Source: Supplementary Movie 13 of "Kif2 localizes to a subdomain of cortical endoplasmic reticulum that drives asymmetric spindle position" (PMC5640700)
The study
The authors use transparent embryos of the ascidian Phallusia mammillata to ask how microtubules are controlled during unequal cell division. Two cells of the 8-cell embryo (the B4.1 pair) carry a specialised cortical region, the centrosome-attracting body (CAB), and divide unequally.

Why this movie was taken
It is a local drug test. A small-bore glass pipette filled with 1% agarose containing 50 µM nocodazole (which depolymerises microtubules) is advanced to the surface of one B4.1 cell near the CAB, starting at nuclear envelope breakdown. Left, bright field; right, fluorescence of the same field. The methods say such embryos were stained with Cell Mask Orange, a lipophilic membrane dye; whether a microtubule marker is also present is not stated. The CAB is not labelled in the frames. The printed clock runs from 00:00:00 to 00:23:31 (read as h:min:s), about 10 s per frame. Scale bar 100 µm. In the last frame the image is shifted down with a blank black band above, probably from repositioning or alignment.

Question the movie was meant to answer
Does a local source of nocodazole near the CAB change spindle position or division in the nearby cell, compared with cells farther away?

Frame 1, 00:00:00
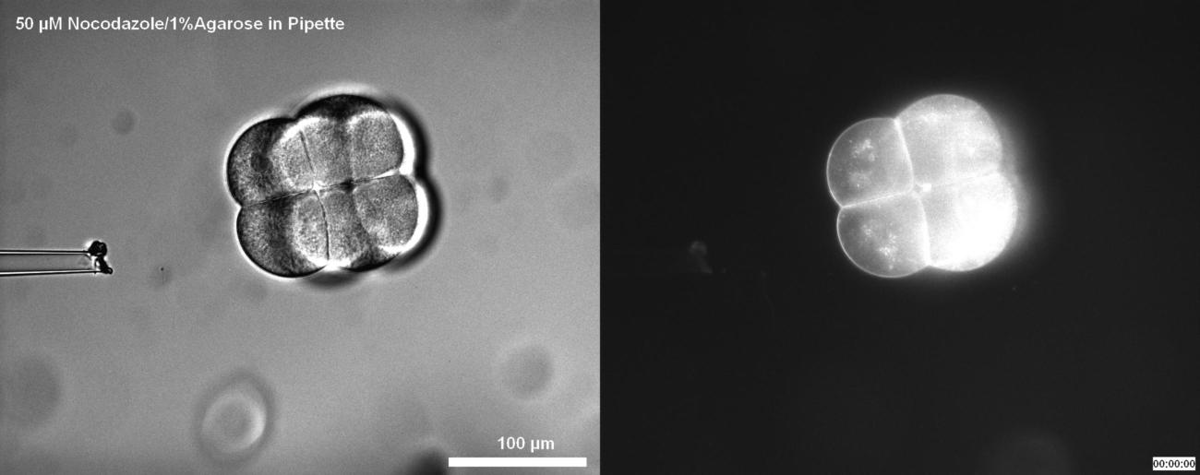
This is a Phallusia 8-cell embryo, whose paired blastomeres mirror each other across the midline. The two sharply focused cells facing the pipette are probably the B4.1 pair, the posterior vegetal cells. In ascidians, each B4.1 cell carries a CAB, a cortical patch rich in endoplasmic reticulum and maternal mRNAs, at its posterior end close to the midline. One spindle pole normally comes to lie near the CAB, so the furrow forms off-centre and cuts off a small posterior daughter. Astral microtubules reaching the cortex transmit the forces that place the spindle, so microtubule loss on one side should unbalance them. The nocodazole pipette tests this: does the nearby spindle shift or fail, while its sister serves as an internal comparison?

For now the embryo is effectively untreated, with the agarose-filled tip still roughly 90 µm away. Both B4.1 cells are rounded and undivided, and the membrane dye outlines intact borders with no furrow. Inside each, dye-positive puncta gather in clusters, probably membrane organelles collected around asters or spindle poles. That fits entry into mitosis at nuclear envelope breakdown, although neither microtubules nor chromosomes can be identified here. The brighter blastomeres on the far side are too blurred by out-of-focus light to stage.

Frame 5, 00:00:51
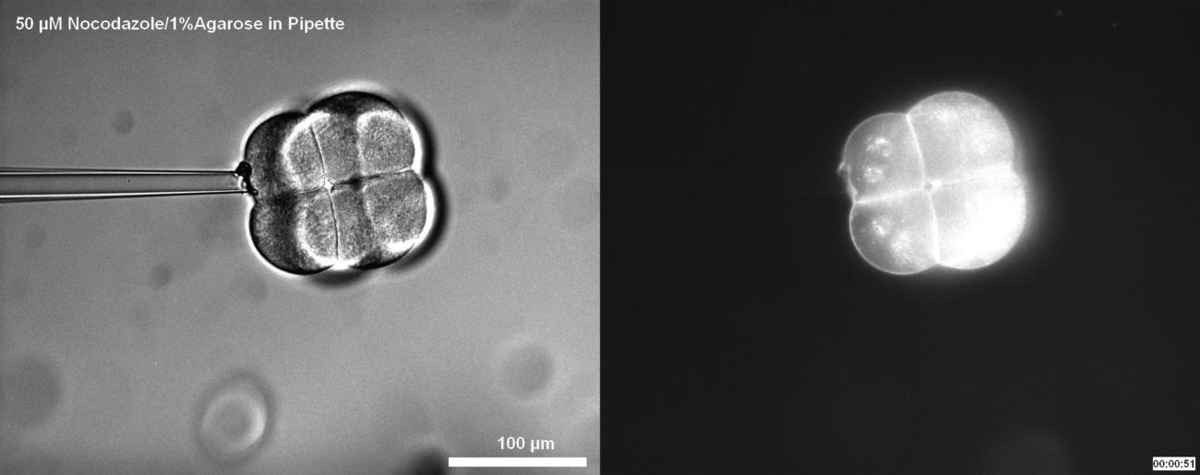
The nocodazole source now touches one B4.1 cell, so local exposure has begun, but neither spindle has visibly responded. Between 20 and 41 s the tip reaches this cell's posterior cortex beside the midline, where the CAB is expected. It dents the surface and nudges the whole embryo, so the flattened cortex and the displacement are mechanical rather than drug effects.

In each B4.1 cell the puncta now resolve more clearly into two clusters, probably membrane organelles gathered around the two spindle poles. Slightly different focus after the push could contribute, since the sister's clusters also look clearer. In the touched cell, one cluster lies nearer the midline and the tip, and the spacing between the two has hardly changed. Nocodazole is small and should diffuse in within seconds to minutes, binding free tubulin so that dynamic astral microtubules near the tip shrink first. With at most about 30 s of contact, intact paired clusters do not yet argue against an effect. No cell has begun to furrow.

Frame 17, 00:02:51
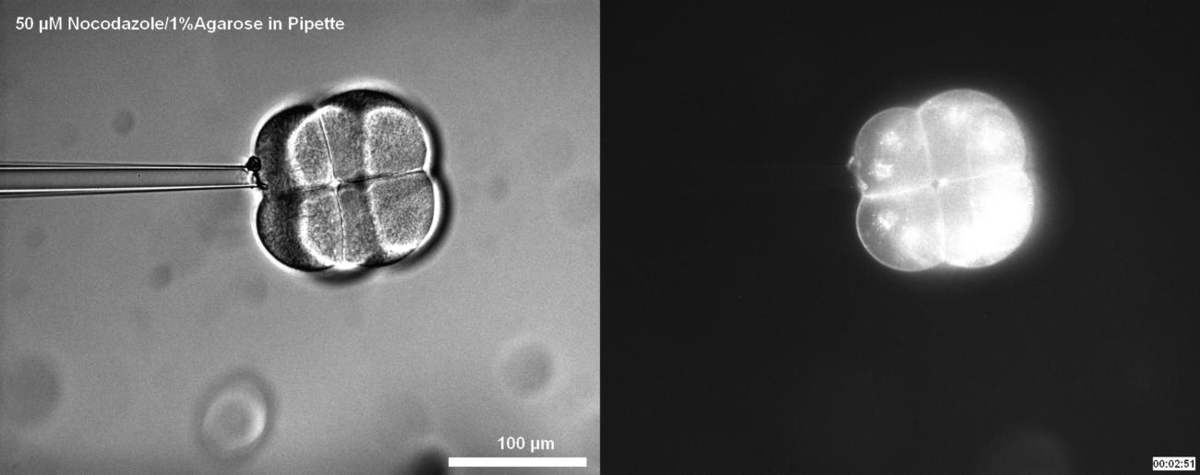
Two minutes of contact have not collapsed the exposed cell's pole-associated clusters or driven them apart. They remain about 23–24 µm apart, and the midline one stays at much the same distance from the dented cortex, moving with the embryo as the pipette edges forward. That cluster has become brighter and more compact, and one cluster in the untouched sister brightens similarly. This probably reflects continued gathering of membrane organelles toward spindle poles as mitosis advances, although focus may contribute. Because the sister shares it, it is not evidence of a drug response.

The organelle clusters are only an indirect readout. Nocodazole could already be trimming astral microtubules near the tip while the poles hold, since spindle microtubules are often less sensitive than astral ones, or too little drug may have entered. The sister's second cluster is too blurred to compare pole spacing. Neither B4.1 cell has begun furrowing.

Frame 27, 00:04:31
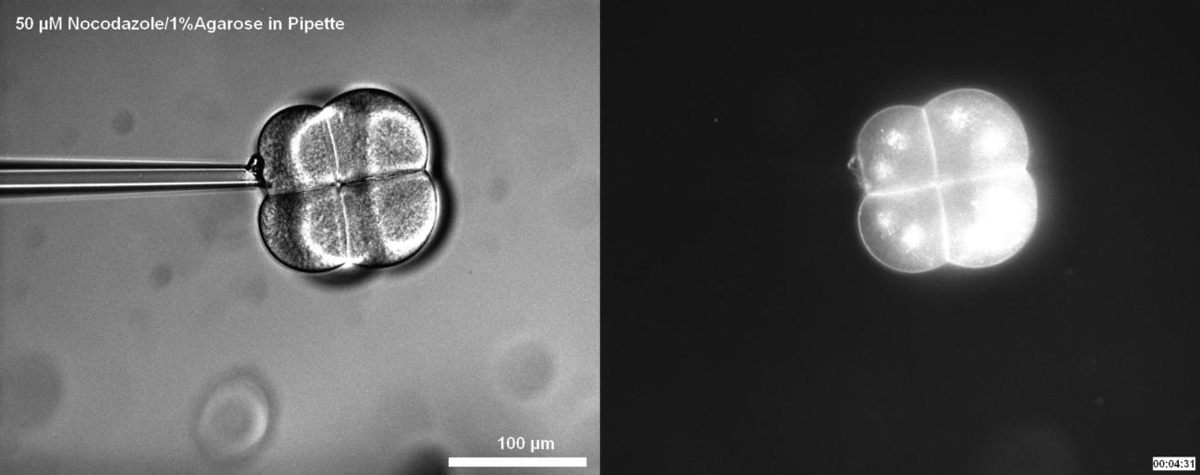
The exposed B4.1 cell still keeps its paired clusters after nearly four minutes of pipette contact, so nocodazole has produced no collapse of the presumed spindle. Its clusters are about 25 µm apart, and the midline one is still set back from the dented cortex; it may have come about 2 µm nearer the posterior end of the midline, too little to call a response. The untouched sister now provides the missing comparison: both its clusters are resolved, about 23 µm apart. A neighbouring anterior blastomere also shows two clusters, suggesting that it too is in mitosis.

These clusters sharpened together between 03:11 and 03:21, when bright-field contrast also changed, so refocusing rather than sudden organelle recruitment explains most of the gain.

Matching spacing is most compatible with both B4.1 spindles remaining bipolar, but it says little about astral microtubules. Partial loss near the tip, or too little drug reaching the cytoplasm, remains possible. Neither cell has furrowed, so division asymmetry cannot yet be judged.

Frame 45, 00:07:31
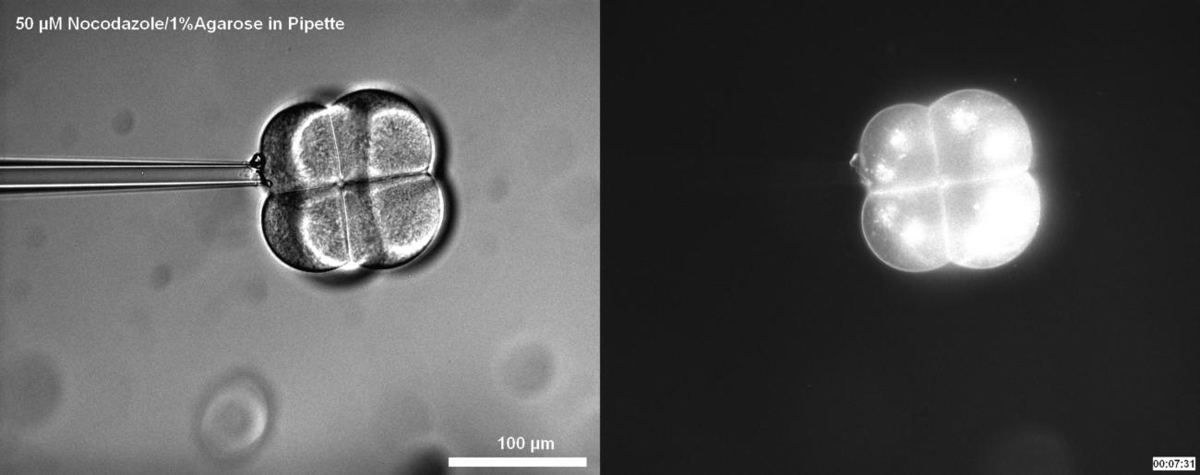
Both B4.1 cells are still in mitosis without a furrow, and in both the posterior spindle pole has begun to approach the cortical corner where the CAB is expected. Since 04:31 the exposed cell's posterior cluster has closed from about 22.5 to 19.5 µm on the posterior end of the midline, and the untouched sister's from about 28 to 24.5 µm. The matching steps are most simply normal attraction toward each cell's own CAB, so nearly seven minutes of nocodazole contact have neither blocked that movement nor clearly hastened it. The two clusters stay separate in each cell, about 26 µm apart in the exposed one and 23 µm in the sister.

Dye-positive clusters have become brighter and more confluent in both B4.1 cells and in the neighbouring anterior blastomere. Continued organelle packing around the poles could contribute, but accompanying brightening of the membranes and cytoplasm suggests that dye loading or focus explains part of it.

Persistent pairs argue against gross spindle collapse, though local loss of astral microtubules would be invisible here. Furrow position, once cytokinesis starts, should be the more telling comparison.

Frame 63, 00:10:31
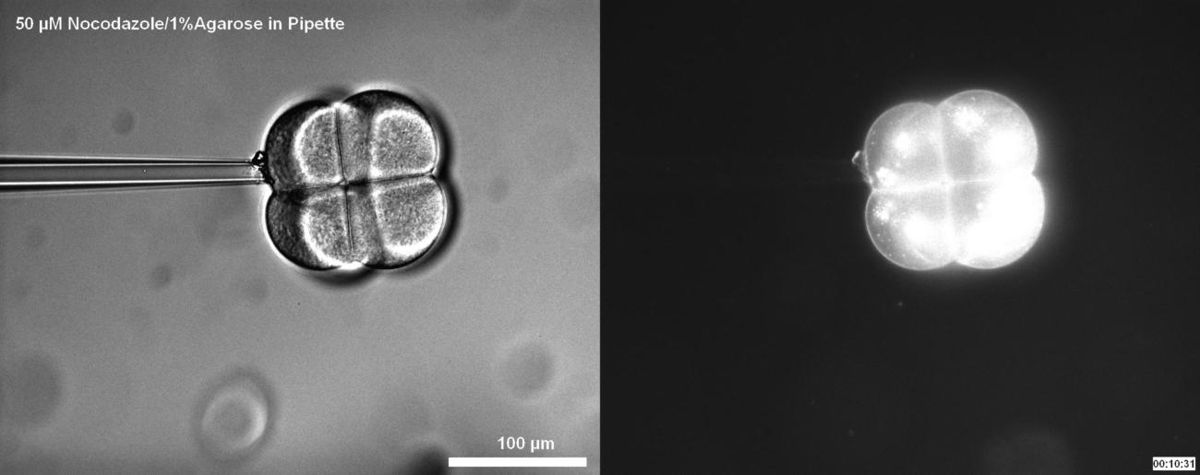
The exposed B4.1 cell's spindle is now moving toward the pipette and CAB corner faster than its sister's. Its posterior pole has closed from about 19.5 to 14 µm on the posterior end of the midline in these three minutes, while the sister's pole went from about 24.5 to 22 µm. The exposed anterior cluster follows by about 3 µm, so the spindle travels partly as a whole while its pole spacing grows only from about 26 to 28 µm. The sister's anterior cluster moves less, although saturation blurs its edges. These shifts exceed the measurement scatter, but the dent deforms the cortex on the exposed side and the embryo has rotated slightly.

The direction argues against simple loss of cortical pulling near the tip, which should let the pole recede. Astral microtubules shortened by nocodazole could push less against the near cortex, or stay attached while shrinking; normal CAB attraction could also simply run earlier in this cell, since both act in the same direction. After almost ten minutes of contact neither B4.1 cell has furrowed, so there is still no exposed-cell delay.

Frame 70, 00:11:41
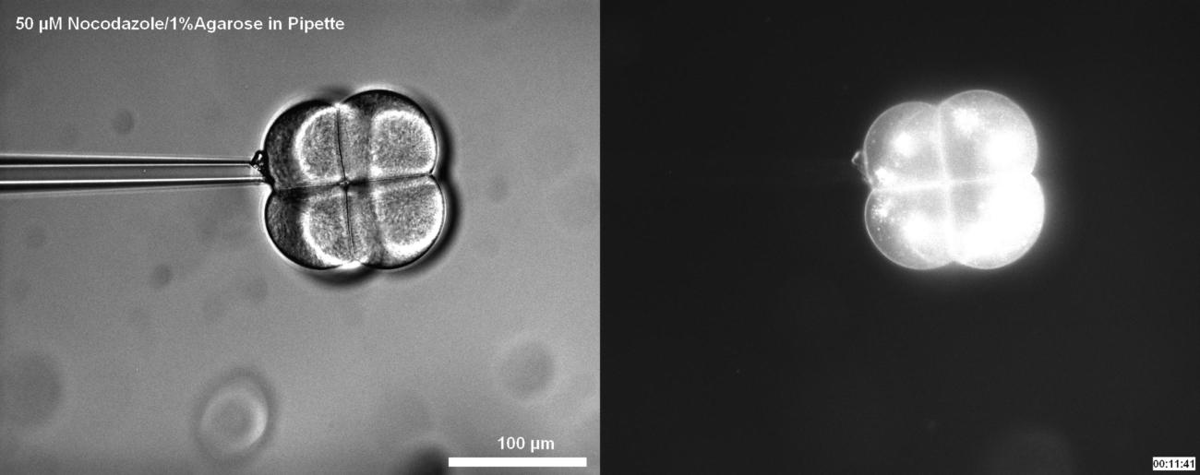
The exposed cell's spindle has stopped advancing, while the untouched sister's is still moving toward its own CAB corner. Over these 70 seconds the exposed posterior pole holds about 14 µm from the posterior end of the midline, beside the pipette tip, whereas the sister's pole closes from about 22 to 20 µm. The exposed spindle may have reached a balance of forces, or the cortex may simply leave it no further room. The sister's continued approach without a pipette shows that much of this movement is the normal CAB-directed one, so what distinguishes the exposed cell so far is mainly that its pole arrived earlier and closer.

The cluster centres are now about 28 µm apart in the exposed cell and 26–27 µm in its sister, although saturation makes the centres uncertain. The increase in both since early mitosis fits normal spindle elongation better than a local drug effect.

After about eleven minutes of contact, neither cell has furrowed, so the exposed cell still shows no delay relative to its sister.

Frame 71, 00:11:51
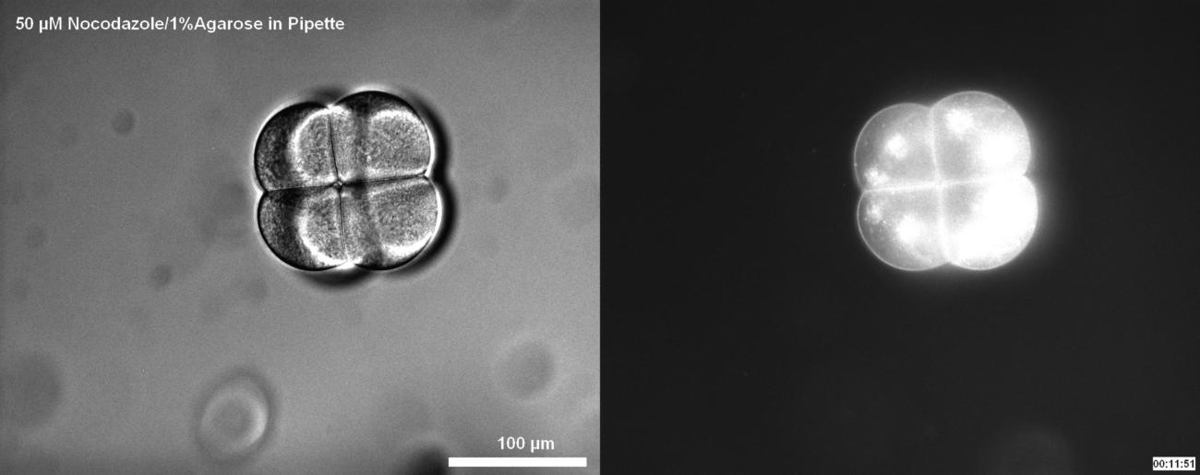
The exposed B4.1 cell is released from the nocodazole source after roughly eleven minutes of contact. Within this 10 s interval the pipette leaves the field, and the cell's posterior cortex springs back to a smooth curve. Such rapid recovery fits elastic recoil from cortical tension and turgor, confirming that the dent was mechanical and the surface is intact.

The spindle does not follow that recoil. The posterior pole stays about 14–15 µm from the posterior end of the midline, as it was just before release, and the two poles remain about 28 µm apart. The local dent therefore thinned the cytoplasm between pole and tip, but it did not create the pole's close position beside the midline corner; the spindle really sits there. The sister's pole is still farther from the same corner, at about 19 µm. The posterior clusters in both B4.1 cells look softer, so slight refocusing is likelier than organelle dispersal in the exposed cell alone.

Neither cell has furrowed. Nocodazole is reversible, so any lost astral microtubules could now regrow as the drug dilutes, though none can be seen here.

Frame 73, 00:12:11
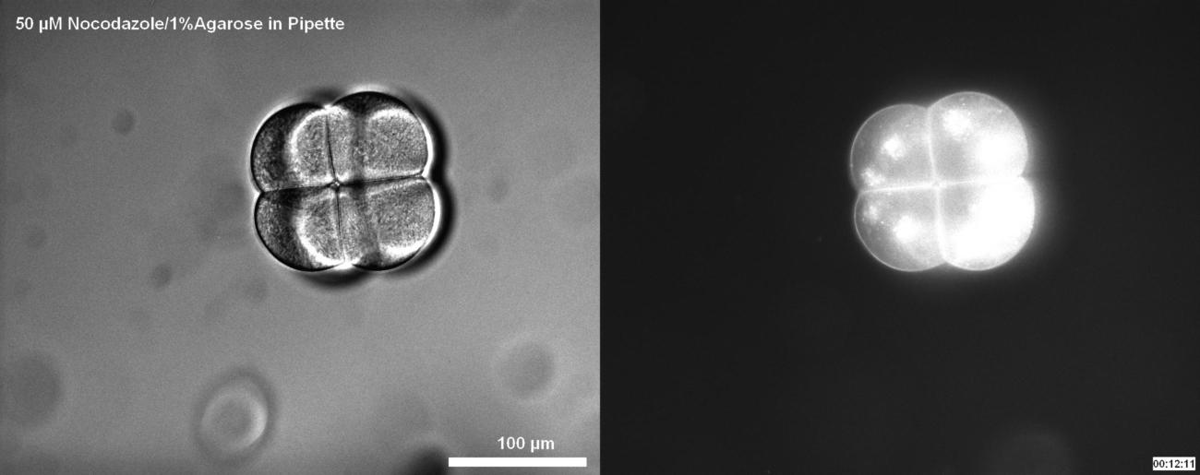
The system did not visibly change in the 20 s after the nocodazole source was withdrawn. The exposed B4.1 cell keeps its smooth posterior cortex, and its two presumed spindle poles remain in place relative to the four-cell junction. Neither it nor its sister has furrowed.

At 12:01 the posterior clusters in both B4.1 cells faded while the inner ones sharpened into separate puncta, and by 12:11 the posterior clusters were visible again. The bright-field texture changed at the same time, so this was a focus excursion rather than organelle dispersal. It suggests that the two poles of each spindle lie at different depths, so the spindles are probably tilted. Pole spacings measured in projection, including mine, may therefore be underestimates.

The tilt appears in both cells, so nocodazole need not explain it. Twenty seconds is probably too short for drug washout and microtubule regrowth to reposition a spindle visibly.

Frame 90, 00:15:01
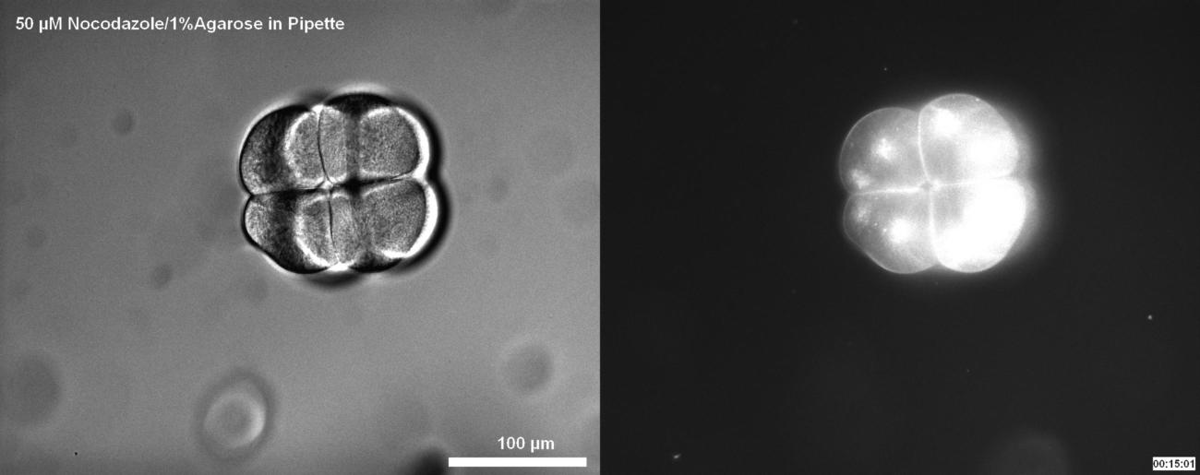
The untouched B4.1 cell is now starting cytokinesis. From about 13:30 its free posterolateral surface flattens, and by 15:01 it is slightly concave, marking off a small posterior lobe beside the midline that holds one presumed spindle pole, while the other stays in the larger anterior part. Its clusters have also moved apart, from about 26 to 29–30 µm, as expected of anaphase elongation. This off-centre ingression is what normal unequal B4.1 cleavage should produce. Probably, falling Cdk1 activity at anaphase lets spindle microtubules direct RhoA and actomyosin contraction to the cortex between the poles.

The exposed cell also lengthens posteriorly and its outer surface flattens slightly, but it shows no clear indentation. Its poles remain about 28 µm apart without comparable elongation, and the posterior one sits about 13 µm from the posterior end of the midline, against 18–19 µm in the sister. This is the first difference in division timing between them. It could mean a short drug-induced delay or weaker furrow signalling, but slight asynchrony or a tilted furrow could look the same. Its slight flattening suggests it too may be entering cytokinesis, so whether a furrow forms, and where, will decide.

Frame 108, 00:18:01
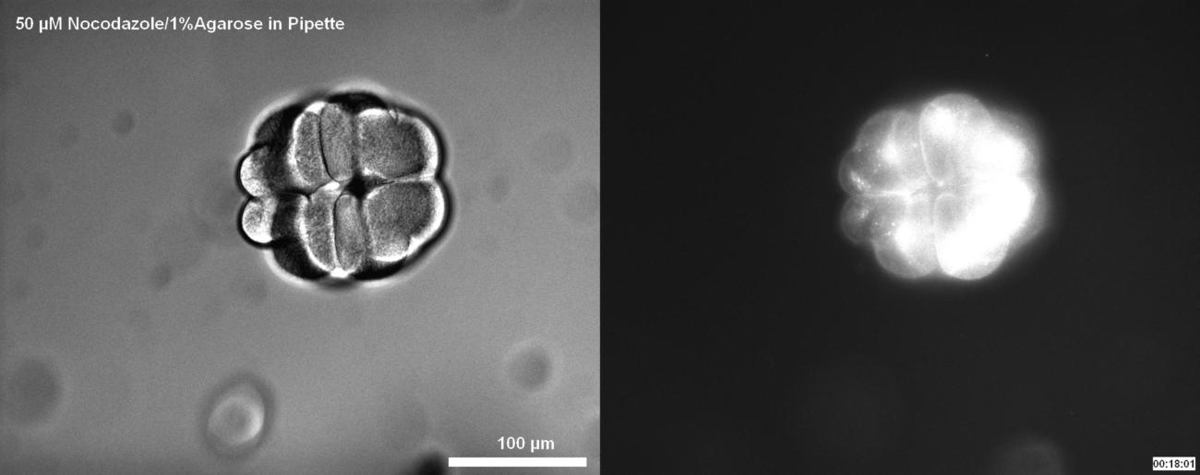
The nocodazole-exposed B4.1 cell now furrows too, and it divides unequally like its sister. The untouched cell's furrow deepens first, rounding up a small posterior lobe by about 16:00. The exposed cell first shows a clear indentation around 16:31, roughly 1.5 min behind. By 18:01 each cell carries a small rounded lobe beside the midline, about 35 µm across in projection, though complete separation cannot be judged.

Actomyosin contraction probably cuts between the poles in both cells, so the exposed spindle evidently stayed bipolar, off-centre and able to signal to the cortex. This favours the lag reading at 15:01 over failed furrow signalling. In an unmanipulated embryo from the same study (Supplementary Movie 1) the two B4.1 cells indent within about 20 s of each other, so this lag is longer than that single comparison. A brief drug delay is therefore possible, but pipette pressure, natural variation and furrow tilt could also explain it. The result does not show that astral microtubules are dispensable, because drug entry is unmeasured and regrowth was possible during the six minutes since withdrawal.

New notches in the anterior embryo outline suggest that other blastomeres are cleaving as well.

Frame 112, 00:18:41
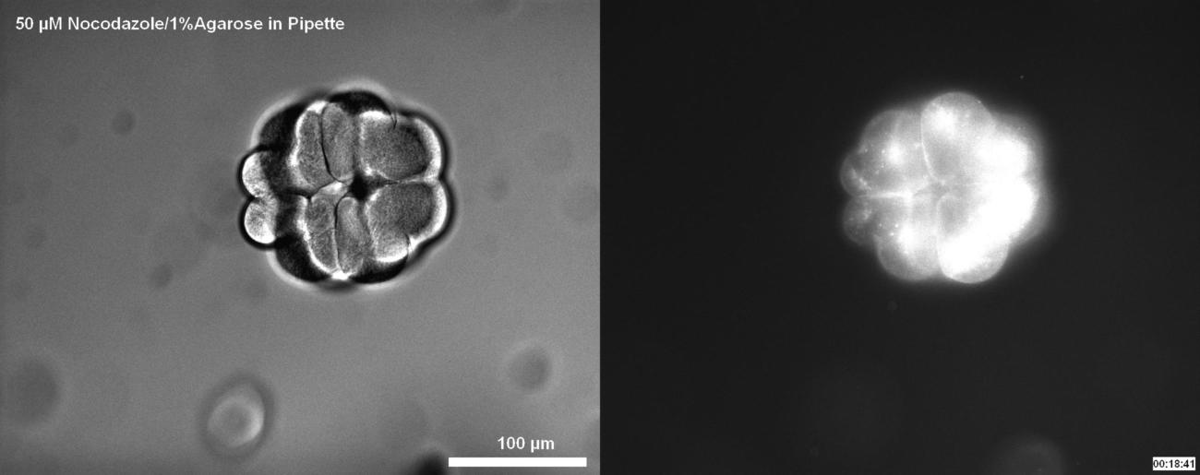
The embryo is completing the 8- to 16-cell cleavage, with the B4.1 furrows already deep and the newest progress in the anterior blastomeres. On one side the notch in the anterior outline sharpens over these 40 s from a shallow step into an angular cleft, with fine lines running inward from it by about 18:31. The matching cleft on the other side already had such lines. They are probably surface folds gathered as actomyosin contracts the furrow, or the new cell boundary seen edge-on. This supports the earlier suggestion that blastomeres far from the pipette are cleaving too. The anterior cleft on the exposed cell's side is not the later one to show these lines, so the exposed B4.1 cell's 1.5 min lag does not look like slower division of that whole side of the embryo. With one embryo, that still does not separate a drug effect from contact or chance.

Both posterior lobes keep their size and place beside the midline, so neither B4.1 furrow is regressing. Sharper puncta behind them and changed cell texture mainly reflect refocusing, and whether the daughters have fully separated remains unclear.

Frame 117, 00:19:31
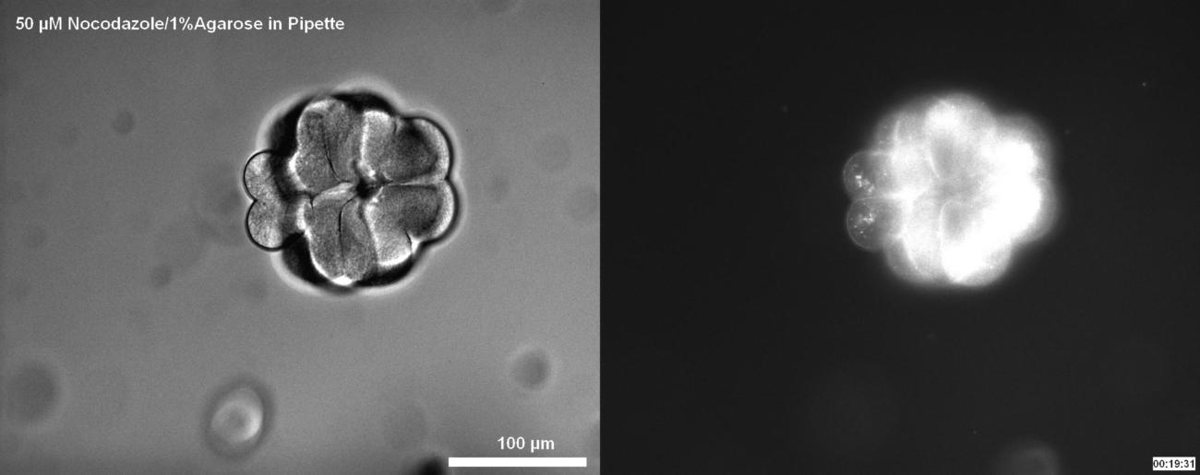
The two posterior lobes, one from each B4.1 cell, persist as small, rounded compartments beside the midline, so unequal cleavage holds in the nocodazole-exposed cell as well as its sister. By 19:31 the membrane dye outlines both more sharply and shows compact puncta inside each. The puncta are probably membrane organelles inherited with the posterior spindle pole, and CAB-associated ER could contribute, but the dye cannot distinguish them. They appear as the larger cells blur, so the focal plane has moved into the lobes and this is not new organelle recruitment.

The similar sizes and contents argue against a lasting drug effect on partitioning, though the final cut between each lobe and its larger sister still cannot be seen.

Elsewhere the embryo outline becomes more lobed. Both anterior clefts deepen, from about 2 µm or less to 2–4 µm, as the anterior cells bulge outward. Daughters are probably still rounding up under high cortical tension at the end of cytokinesis rather than settling against each other, although the focus shift affects how sharp the seams between the lateral cells look. No furrow regresses.

